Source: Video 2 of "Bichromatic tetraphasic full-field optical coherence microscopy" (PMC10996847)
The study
The authors build a label-free, camera-based optical coherence microscope that records backscattered light at several phase shifts in two colour bands at once, and try it on cells, small animals, tumors and leaves.

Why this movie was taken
It tests the method on scattering tissue. MAT B III rat mammary adenocarcinoma cells were injected under the skin of rats; the tumor was removed after 7 or 8 days, just after death, and imaged fresh in saline. No dye is used. Left column: dynamic OCM intensity (real part, -3 to 3 a.u., blue to salmon). Right column: reconstructed phase (0 to 0.5 rad, blue to red). Top row (Q13): 535-560 nm; bottom row (Q24): 510-545 nm; all four show the same field. Signals are filtered to 0.36-3.74 Hz, and each frame's heat map is laid over the average image of all frames, so fixed structure comes partly from that average. Lamp output varies, so whole-field flicker may be instrumental. Printed clock 0.0 to 66.3 s, about 0.3 s per frame; scale bar 25 µm. Exact imaging depth is not stated for this movie.

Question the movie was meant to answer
What, if anything, moves or changes in the fresh tumor tissue over about a minute, where, and how do the two colour bands and the two contrasts compare?

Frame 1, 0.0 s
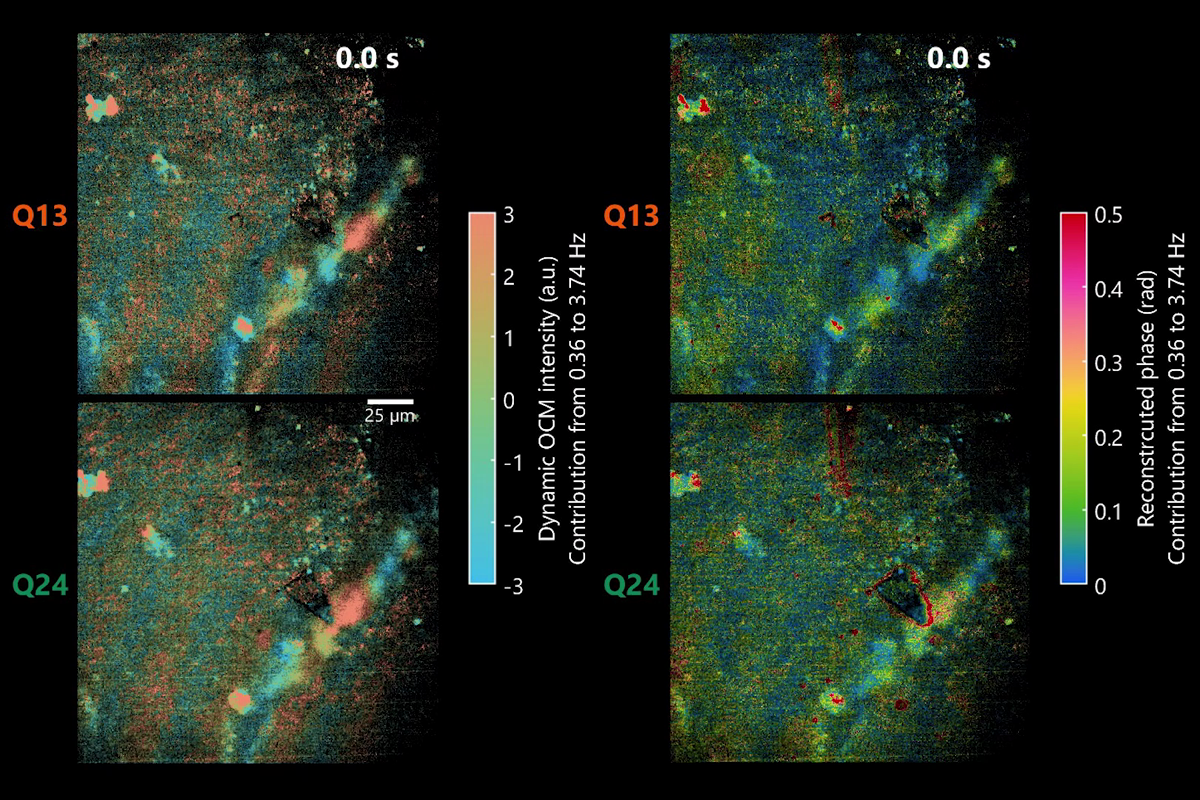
This is fresh MAT B III mammary adenocarcinoma, normally a crowded mix of carcinoma cells, host stroma and thin-walled, often irregular vessels. In a living tumor, blood flow, organelle transport and cell-surface movement would all shift the scatterers. Here the heart has stopped, so pumped perfusion is gone, but cells in excised tissue can stay metabolically active for a while, and fluid can still drain or slosh. The filter keeps changes lasting roughly 0.3 to 3 s, fast enough for jostling cells, organelles or fluid but too fast for cell migration.

At the start, the strongest organized fluctuation lies in an oblique strand about 15 µm wide and over 100 µm long, which splits into two fainter strands at one end. Neighbouring segments carry opposite intensity signs in both bands, so its contents may not be changing in unison. However, the surrounding parenchyma also carries broad oblique bands of alternating sign, which cross tissue borders and so more likely reflect the filter's start-up or a field-wide fringe than cells. The strand's calibre and branching suggest a small vessel holding residual blood cells, though a loosely anchored stromal fibre is possible. A few compact, roughly cell-sized spots also stand out, including one at the fork, and are probably single cells or debris. Direction of movement, if any, needs later frames.

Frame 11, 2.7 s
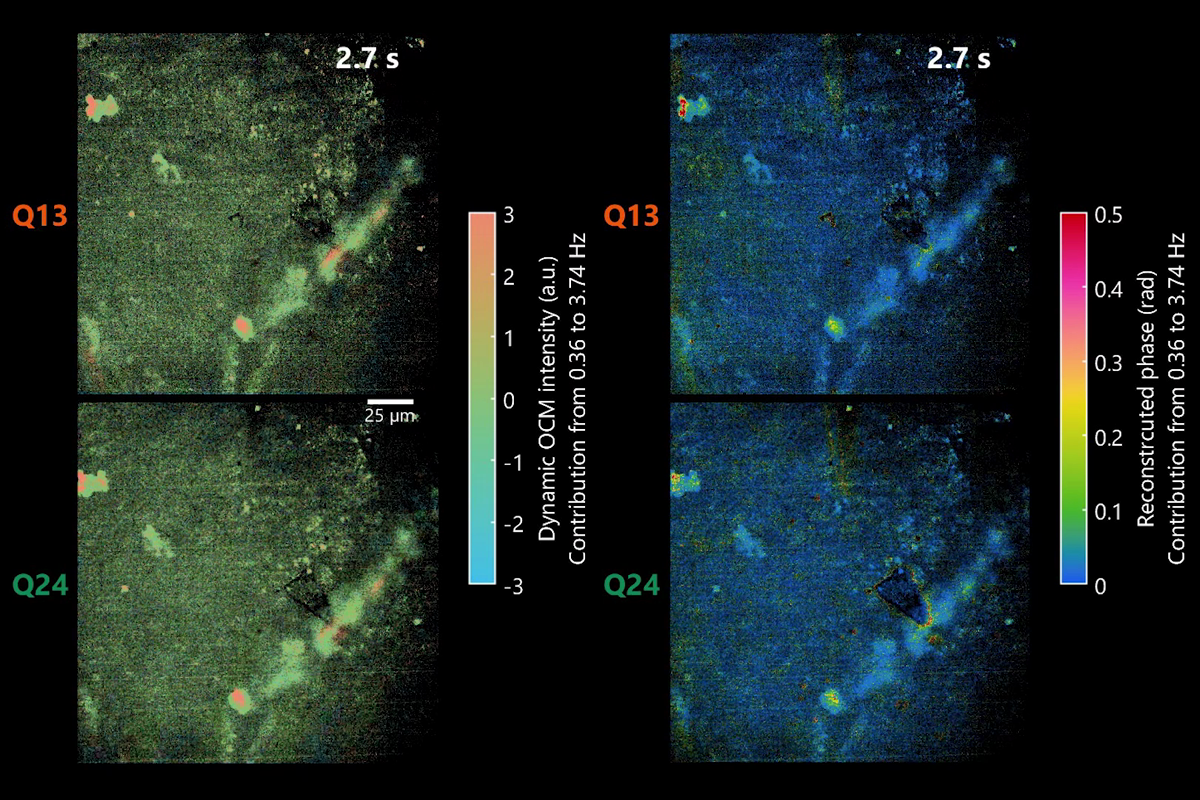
Most of the tumor is mechanically quiet at this timescale. Within about a second, the parenchyma's broad intensity swings fade to near zero in both bands, as a filter start-up would. Its phase signal then rises and falls across the whole field, which fits bulk tissue shift or instrument drift better than many cells acting together.

The strand calms too, so its opposite-signed segments at the start may be the same start-up and are weak evidence for moving contents. Better evidence follows. From about 1.8 s, a small positive patch with a negative one behind it advances along the upper half toward the fork in both bands, covering roughly 40 µm by 2.7 s, when it lies next to the dark gap. At about 45 µm/s this is far too fast for cell crawling. It could be residual blood cells or loose debris carried by draining fluid, or a fringe sweeping a tilting fibre.

The compact body at the fork and the cluster at the tissue's far side remain strongly fluctuating, though with lower phase than at the start. They are probably loosely held cells or debris rocking where they sit; intracellular motion is possible but not resolved. The structural image is an average over the movie, so an unchanging outline is not evidence that either stays still.

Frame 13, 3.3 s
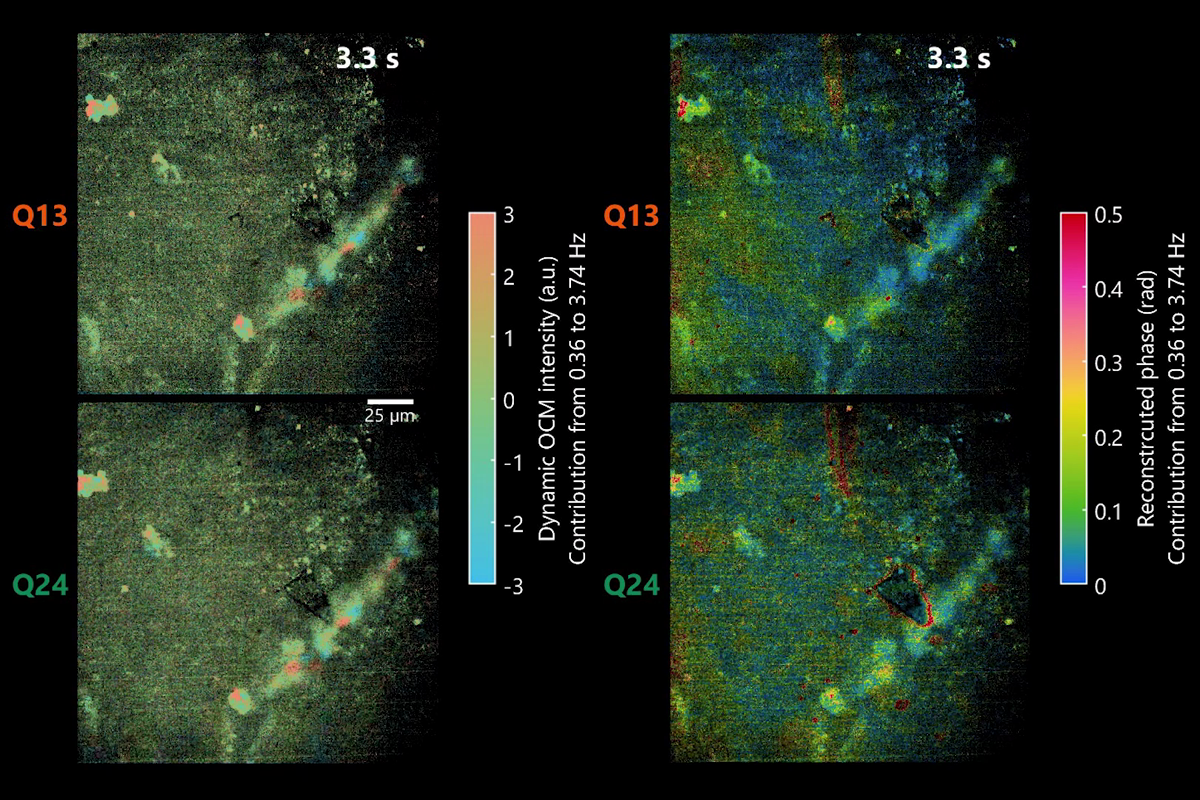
The strand's contents keep shifting toward the fork. Two positive patches, one in the upper half and one that starts beside the dark gap, each step roughly 30 to 35 µm forkward over 0.6 s in both bands, and the leading one enters the lobe above the fork. Negative patches reappear beside them, as expected when a scatterer travels through successive interference phases. That step is about 55 µm/s, a little faster than before, too fast for cell crawling but plausible for residual blood cells or debris carried in fluid draining through a slack vessel. The signs now return well after the start-up swings have died, so they are not a filter artefact. Interference fringes sweeping a tilted, slightly displaced fibre would still look similar.

That caution matters because the parenchyma's phase rises broadly and unevenly at the same time, most on the side away from the strand, while its intensity stays near zero. Slight tissue displacement or drift fits this better than cellular activity. The high phase at the dark gap's rim is probably unreliable, given its weak backscatter. The fork body stays anchored.

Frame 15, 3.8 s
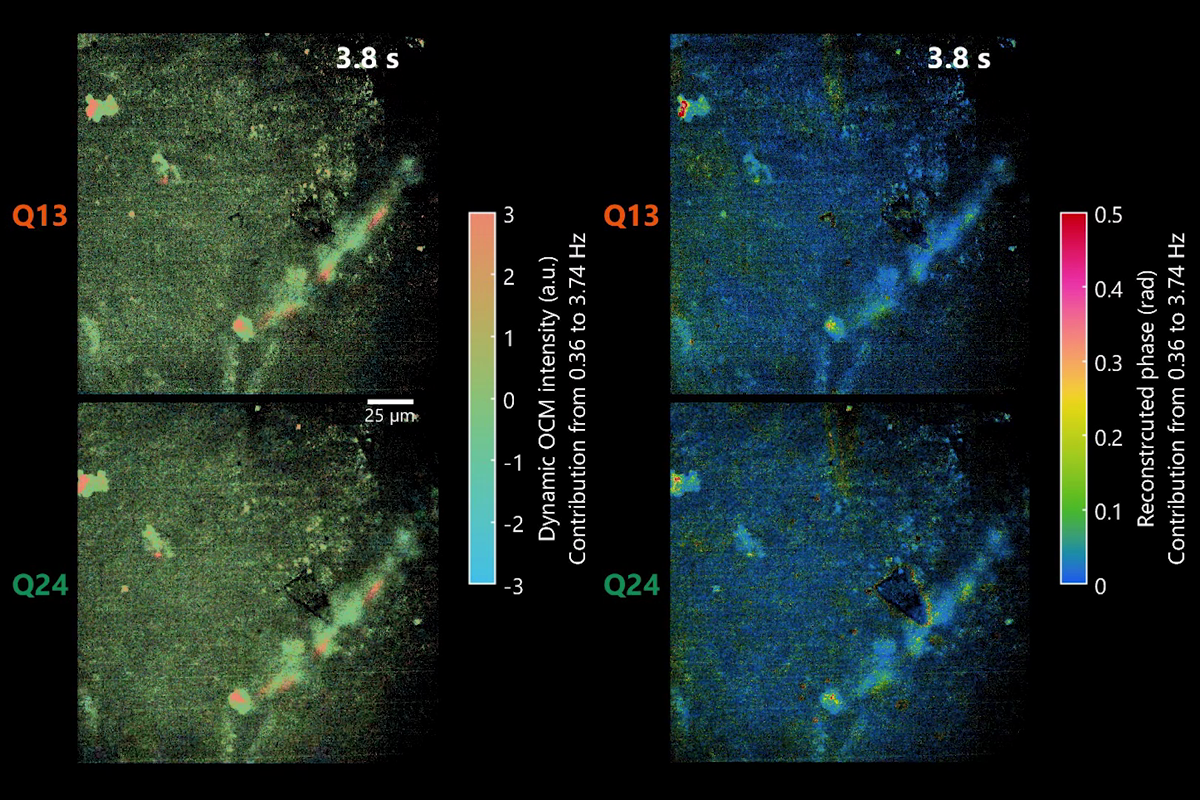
The strand's contents probably keep shifting toward the fork. Three positive patches, in its upper half, beside the dark gap and just above the fork, each appear further along in both bands. They advance roughly 15 to 25 µm in about half a second, near 35 to 40 µm/s and slower than the step just before. From 1.8 s onward the leading patch has covered about 90 µm at an average of about 44 µm/s, at fairly regular intervals, so it is probably one travelling object or slug. Residual blood cells or debris carried in draining fluid would suit this, although fringes sweeping a bent fibre are not excluded. The negative patches have largely gone, so the train is less distinct.

The parenchyma's raised phase holds, then collapses toward zero across the field in the last 0.3 s. Its suddenness and breadth favour a brief bulk shift or instrument drift over cellular activity. Because the patches advance before and through that collapse, they are not simply following it, which modestly favours internal movement. The fork body and far cluster still fluctuate in place, the cluster keeping high phase.

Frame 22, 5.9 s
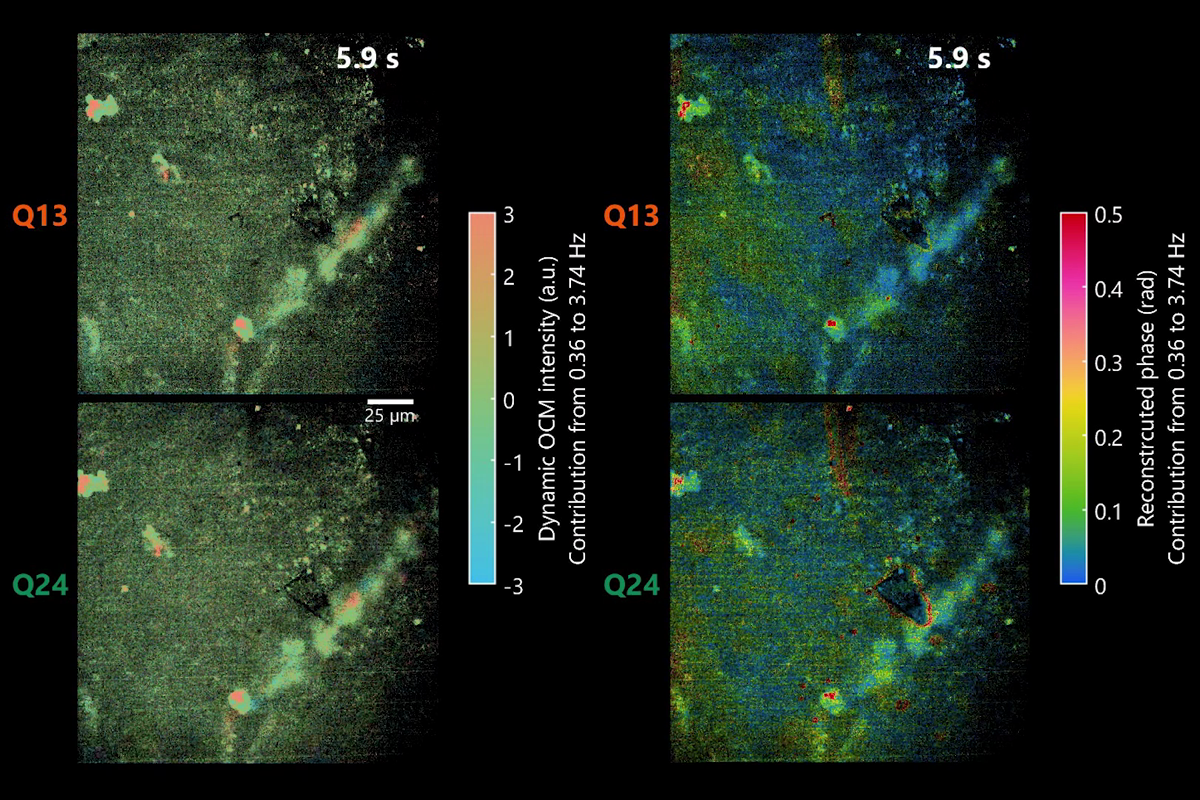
The strand's contents probably pass the fork. The patch that lay just above the fork at 3.8 s is followed by a positive streak in the outer branch at 4.4 s, farther down it at 4.7 s, in line with its earlier course at roughly 30 µm/s. A second patch follows behind, reaching the dark gap by 4.7 s before fading. The strand is then quieter until about 5.3 s, when a new patch appears in the upper half; by 5.9 s it lies about 25 µm farther forkward in both bands, with a negative fringe behind it. Repeated pulses in one direction fit residual blood cells or loose debris carried by draining fluid; an intermittently tilting fibre explains the streak in the branch less easily.

The fork body behaves differently. Its phase climbs over about a second to a saturated core at nearly the same spot. It starts rising while the parenchyma is still low, so it is probably a loosely held cell or debris particle rocking in place.

The parenchyma's phase rises, falls and rises again, most strongly away from the strand, with intensity near zero. This repeated broad pattern still favours slight tissue displacement or drift over cellular activity.

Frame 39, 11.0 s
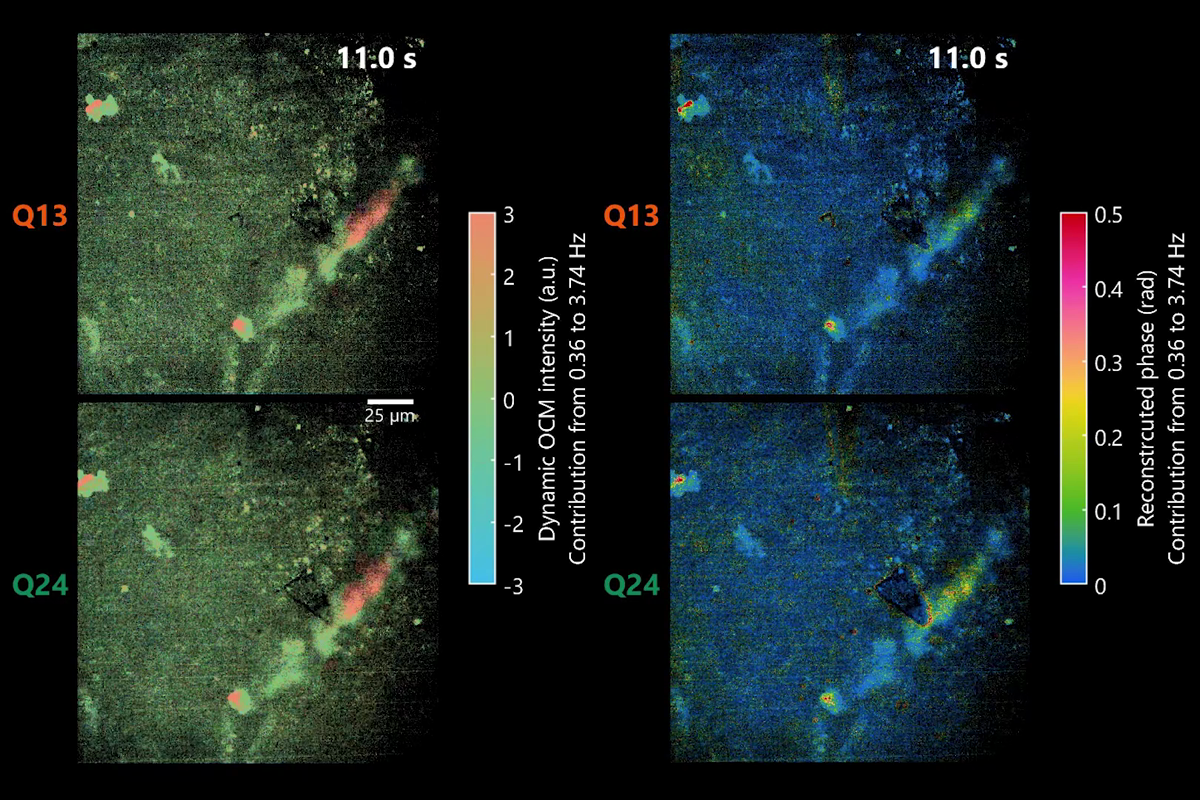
The strand carries a succession of forkward pulses that builds to its strongest burst since the opening. One small patch runs from the upper half to the fork between about 5.9 and 8.0 s, and a second from the dark gap to the fork between 8.0 and 9.5 s, both near 40 µm/s in both bands. A strong patch then appears at the far end at 9.8 s with a negative segment ahead of it, and its centre advances about 45 µm by 11.0 s, when it is a positive stretch about 40 µm long.

A separate patch, about 6 to 8 µm across, meanwhile drifts the same way outside the strand, along its outer flank, covering roughly 22 µm from 8.6 to 10.7 s at about 11 µm/s. That is cell-sized and off the strand, so a flexing fibre cannot carry it. A loose cell or debris particle in moving fluid fits better, and the strand's pulses may be similar material inside a slack vessel or in a current along it.

The strand's active segment gains phase just as the parenchyma's phase falls to its lowest level in this interval, so the strand is not merely following bulk drift. The fork body's phase eases with the parenchyma's, so its earlier saturation may partly reflect shared displacement.

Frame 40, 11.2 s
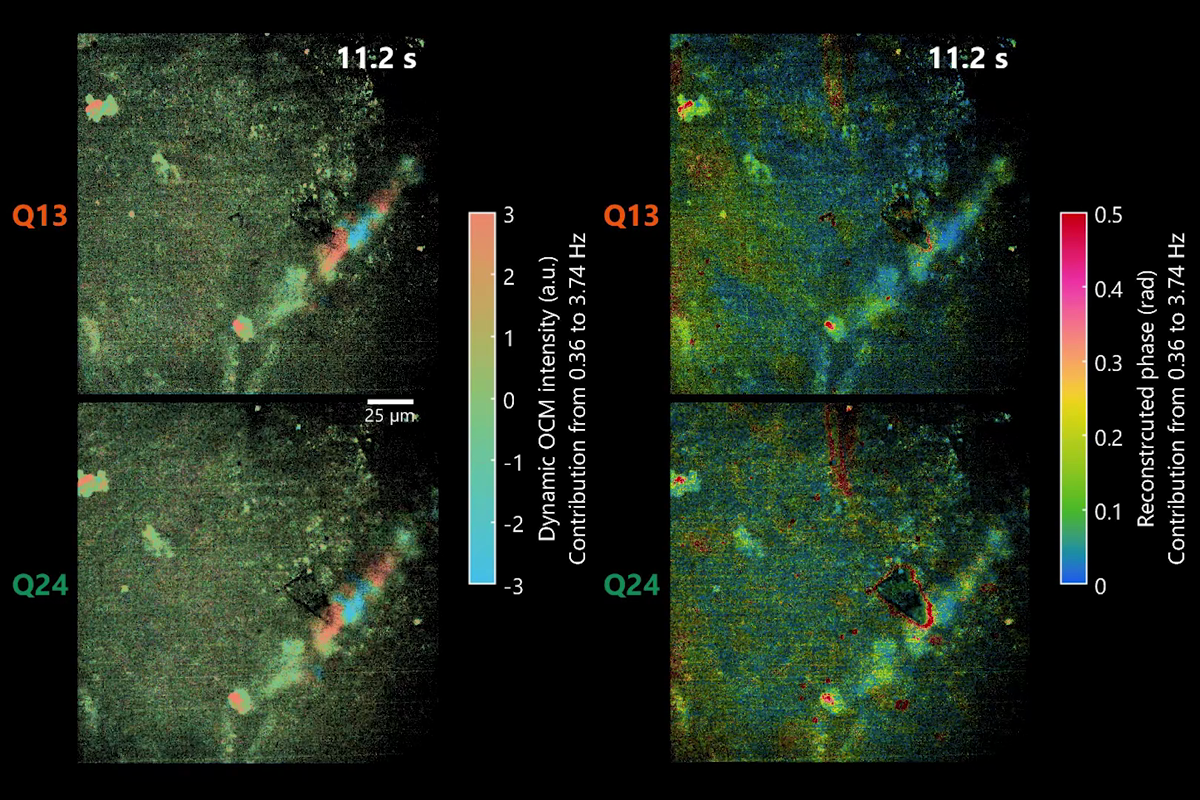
The strand's burst keeps moving forkward and breaks into a train. In about 0.3 s the long positive stretch is replaced by a positive, negative, positive sequence in both bands: a remnant toward the far end, a negative segment where the stretch had been, and a new positive patch beside the dark gap. The positives sit roughly 40 µm apart. A train of alternating signs is what a moving group of scatterers should give, because in backscatter interferometry an axial shift of only about 0.1 µm can reverse the sign. Draining blood cells or debris therefore remain possible, but a flexing vessel wall or fibre could produce the same sequence.

The parenchyma's phase rises unevenly, most on the side away from the strand, while the strand's active segment loses phase, again out of step. The fork body's core re-saturates with the parenchyma, supporting shared displacement. Phase in the weakly scattering gap rim and nearby band saturates mainly in Q24, so it is probably unreliable.

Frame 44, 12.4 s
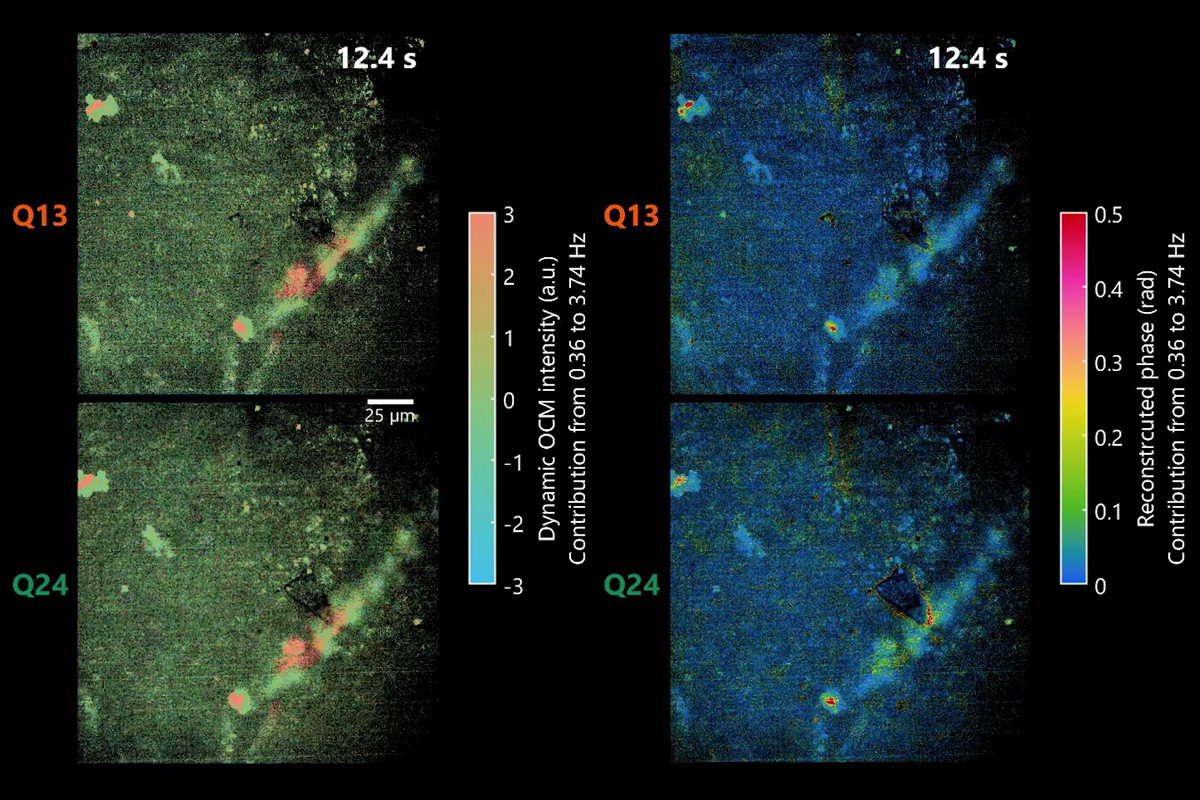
The strand's disturbance again travels toward the fork and then dies down behind its front. By 11.5 s the signs along its upper half have largely reversed in both bands: the former negative segment turns positive, with negative segments on either side. A negative segment reaches the space between the dark gap and the lobe by about 11.8 s, and positive signal replaces it by 12.4 s as the upper strand quiets. The leading positive patch slows beside the gap from 11.2 to 12.1 s before moving on, so transport is uneven.

A small positive patch lies on the outer side of the lobe at 11.5 to 11.8 s, and a faint streak is in the outer branch by 12.4 s. This continues the course of the patch that was drifting along the strand's outer flank, so the branch probably receives that material from outside the strand and not through the fork. Loose cells or debris carried in fluid fit both routes; a flexing wall or fibre could still explain the strand's own sign changes.

Parenchymal phase declines, then drops to near zero at 12.4 s, consistent with bulk motion or drift subsiding. The fork body and far cluster keep high-phase cores through that drop, so shared displacement cannot fully explain them; local rocking probably contributes.

